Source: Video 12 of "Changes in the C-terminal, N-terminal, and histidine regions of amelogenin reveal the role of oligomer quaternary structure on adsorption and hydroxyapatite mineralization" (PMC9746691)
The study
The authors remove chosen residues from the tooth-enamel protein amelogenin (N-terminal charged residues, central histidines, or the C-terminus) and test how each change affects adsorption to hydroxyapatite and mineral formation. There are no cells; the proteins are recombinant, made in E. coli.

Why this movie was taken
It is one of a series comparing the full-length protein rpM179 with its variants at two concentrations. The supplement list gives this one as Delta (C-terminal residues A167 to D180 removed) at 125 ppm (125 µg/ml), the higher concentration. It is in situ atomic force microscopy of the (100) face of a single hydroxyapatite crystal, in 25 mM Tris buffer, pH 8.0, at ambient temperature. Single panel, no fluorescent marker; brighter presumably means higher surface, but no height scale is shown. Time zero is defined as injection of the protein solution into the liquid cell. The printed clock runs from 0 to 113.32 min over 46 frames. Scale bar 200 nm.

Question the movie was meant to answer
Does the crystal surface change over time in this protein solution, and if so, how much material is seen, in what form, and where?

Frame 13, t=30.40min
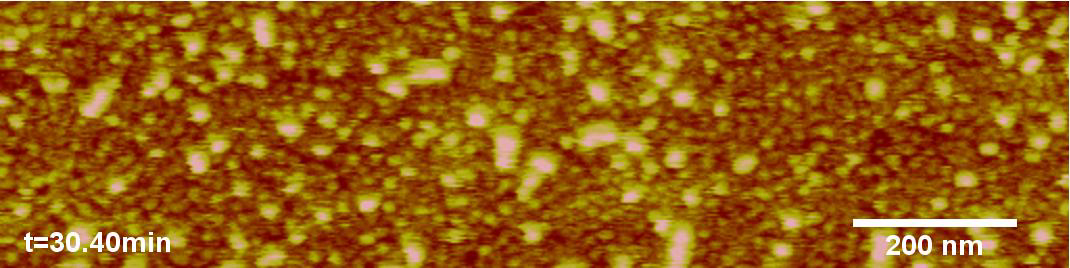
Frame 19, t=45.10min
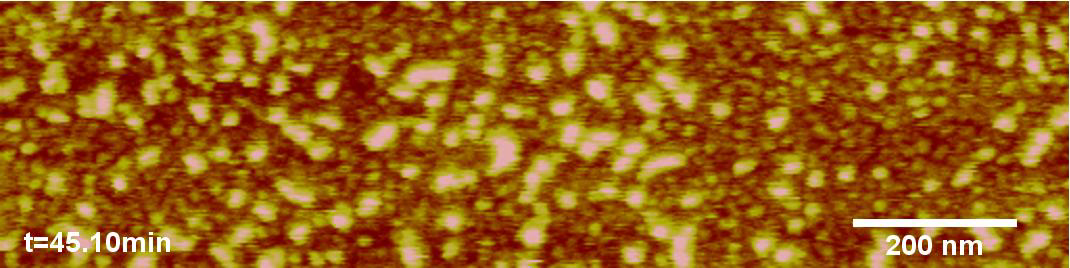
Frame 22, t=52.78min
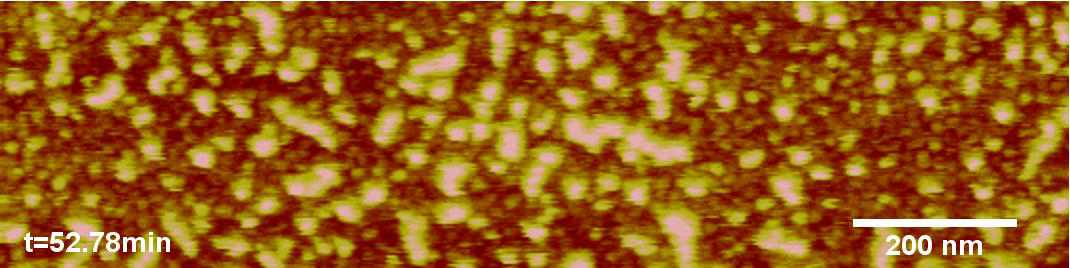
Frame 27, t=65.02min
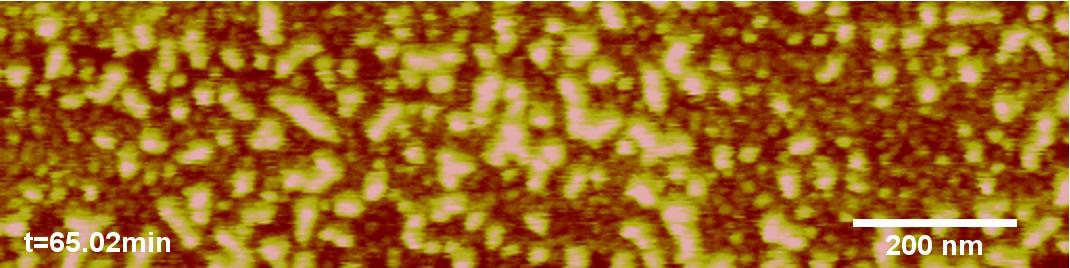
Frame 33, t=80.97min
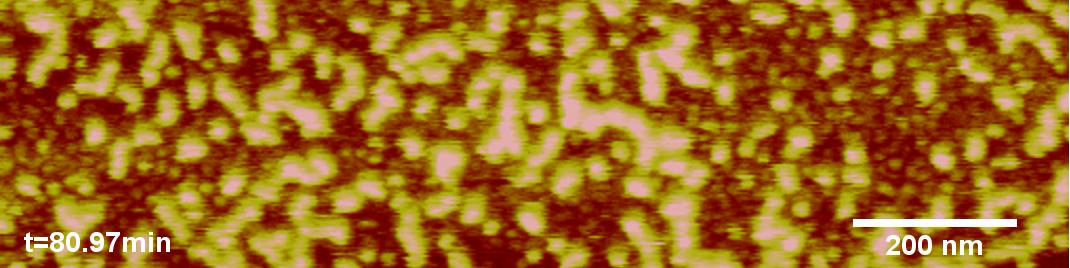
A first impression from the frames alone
Beaded particle chains smooth into uniform worm-like strands of nearly constant width. Frames show a round particle gaining a second lobe by 52.78 min, becoming a three-lobed rod at 57.53 min and a smoother rod by 65-75 min. The lobed chain of 52.78 min is a smooth curve by 70.13-74.98 min, about as wide as one particle. Lengthening without widening and loss of bead identity suggest internal reorganisation, not only bridging. Inference: losing the hydrophilic tail makes the protein more hydrophobic overall and may favour a sphere-to-cylinder change, as in worm-like micelles of other amphiphiles. Tip broadening and a clipped height scale could hide remaining beads.

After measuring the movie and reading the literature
Tooth-protein particles join into even-width strands
On a tooth-mineral crystal, particles of shortened amelogenin join into strands about one particle wide whose joints look smoother with time, but two variants that keep the removed tail make similar strands at the same surface coverage, so tail loss is not required.

What cannot be settled comes first. Whether beads truly vanish needs unclipped heights, and 28-76% of the strand ridge is saturated. Over the whole field the number of bead peaks per length does not fall, and I did not test elongation against randomly placed particles.

What is seen is this. Amelogenin lacking its tail carpets the apatite face and a taller second population lands on the carpet. Both structures the first reader named are built from separate particles. The L-strand goes from about five at frames 19-20 to a continuous ridge at 30-31; the rod's lobes are notched at 29-30 and nearly smooth by 31-38. In the L-strand the largest dip goes from 61 counts to undetectable, but dips of 41-52 counts return at frames 38-40. Across the field, joints are shallower the longer they have existed, 32 to 8 counts, though that grouping is partly confounded, and strands widen somewhat with age. Elongated objects are still only 17-20 nm wide, like compact particles, while their median length goes from about 60 to 99 nm.

The tail-loss explanation is contradicted as a requirement. Of five other movies, two show such strands, H2 and H8, and both proteins keep the tail. At the same coverage, 0.23, Delta, H8 and H2 have 26, 25 and 27 elongated objects, median lengths 74, 72 and 74 nm and widths 18.2, 18.6 and 18.1 nm. Surface coverage is therefore the better predictor in these three movies. Full-length protein, SEKR and dilute Delta show no strand population, but their second layers are too sparse for a fair comparison.

The best account is sticking followed by in-fill: the strand area gains material while smoothing (52 to 76 counts). Internal rearrangement into a cylinder is not excluded. Nor is a display and tip effect: simulated beads 14-18 nm apart under an 8-10 nm tip would leave dips of 6-18 counts, as mature strands do. Steady tip blunting is unlikely, since compact particles do not broaden after frame 22, although first-layer texture does become smoother.

The source paper shows elongated Delta and H2 features in Fig. S3 and says H8 adsorbates aggregate, but I found no description of joining or smoothing. The nearest independent paper opened, PMC4806362, describes ribbons of similar width that need calcium and phosphate. What remains new is the joining sequence and the likeness of three variants at equal coverage, from one movie each.

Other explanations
1. Sphere-to-cylinder internal reorganisation (about 0.15). For: smooth ridge at f30-31 and near-constant width. Against: joining of particles with mass gain, reopened gaps, no fall in field bead density. The deciding test, raw height profiles, cannot be run.

2. Loss of the hydrophilic C-terminus as a required cause (below 0.05; a contribution through coverage is open). Against: H2 and H8 keep the C-terminus and match Delta at coverage 0.23; Delta at 15.6 ppm makes no strand population. By the paper's hydropathy index H8 is the most hydrophobic yet reaches that coverage latest.

3. Display or tip effect as the whole account of smoothness (about 0.2). For: ridge clipping; simulated beads 14-18 nm apart under an 8-10 nm tip dip only 6-18 counts, like mature strands; first-layer texture correlation rises from 0.44 to 0.68, which may mean lost sharpness. Against: compact particles do not broaden after f22; real gaps of 40-60 counts fill.

4. Chance contact of randomly placed particles explains elongation but not the in-filling (not tested; at least a contributor).

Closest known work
PMC9746691 (opened, source): nearest. Same: images of elongated second-layer features for Delta and H2, and aggregation stated for H8. Left as new: joining order, width near one particle, joint in-filling, and likeness of three variants at matched coverage.

PMC4806362 (opened, passages): nearest independent. Same: elongated amelogenin assemblies by AFM, ribbons 16.7 nm wide for rH174, ribbons also from cleaved rH146. Differs: calcium and phosphate needed, microns long over days; here short crooked strands in Tris on apatite in 1-2 h.

PMC3184955 (opened, passages): self-assembly through terminal contacts by NMR; the returned passages hold no surface strands.

PMC3440338 and PMC7216246 (not opened; abstracts only): transthyretin oligomers by in situ AFM; amyloid-like amelogenin.

Seven searches returned no paper on this behaviour. Paywalled amelogenin nanochain and surface-AFM work could not be read.

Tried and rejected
Went against the reading: field bead-peak density does not fall, although chains are recruited throughout, so this test is weak; gaps reopen; local width rises with age; texture correlation rises, cause unresolved; component counts in the strand area are too noisy to show joining.

The threshold measure also gave a few long objects in movies scored as absent: SEKR f3 (11, a crowded first layer), M179 f15 (1), Delta 15.6 ppm f30 and f43 (1 each).

Whole-field clipping of 1-2% was misleading, since it is concentrated on ridges.

My first reading that H2 makes strands more strongly and H8 only weakly was dropped: at equal coverage they match Delta.

Not run: random-placement null, age test in H8, unclipped profiles.

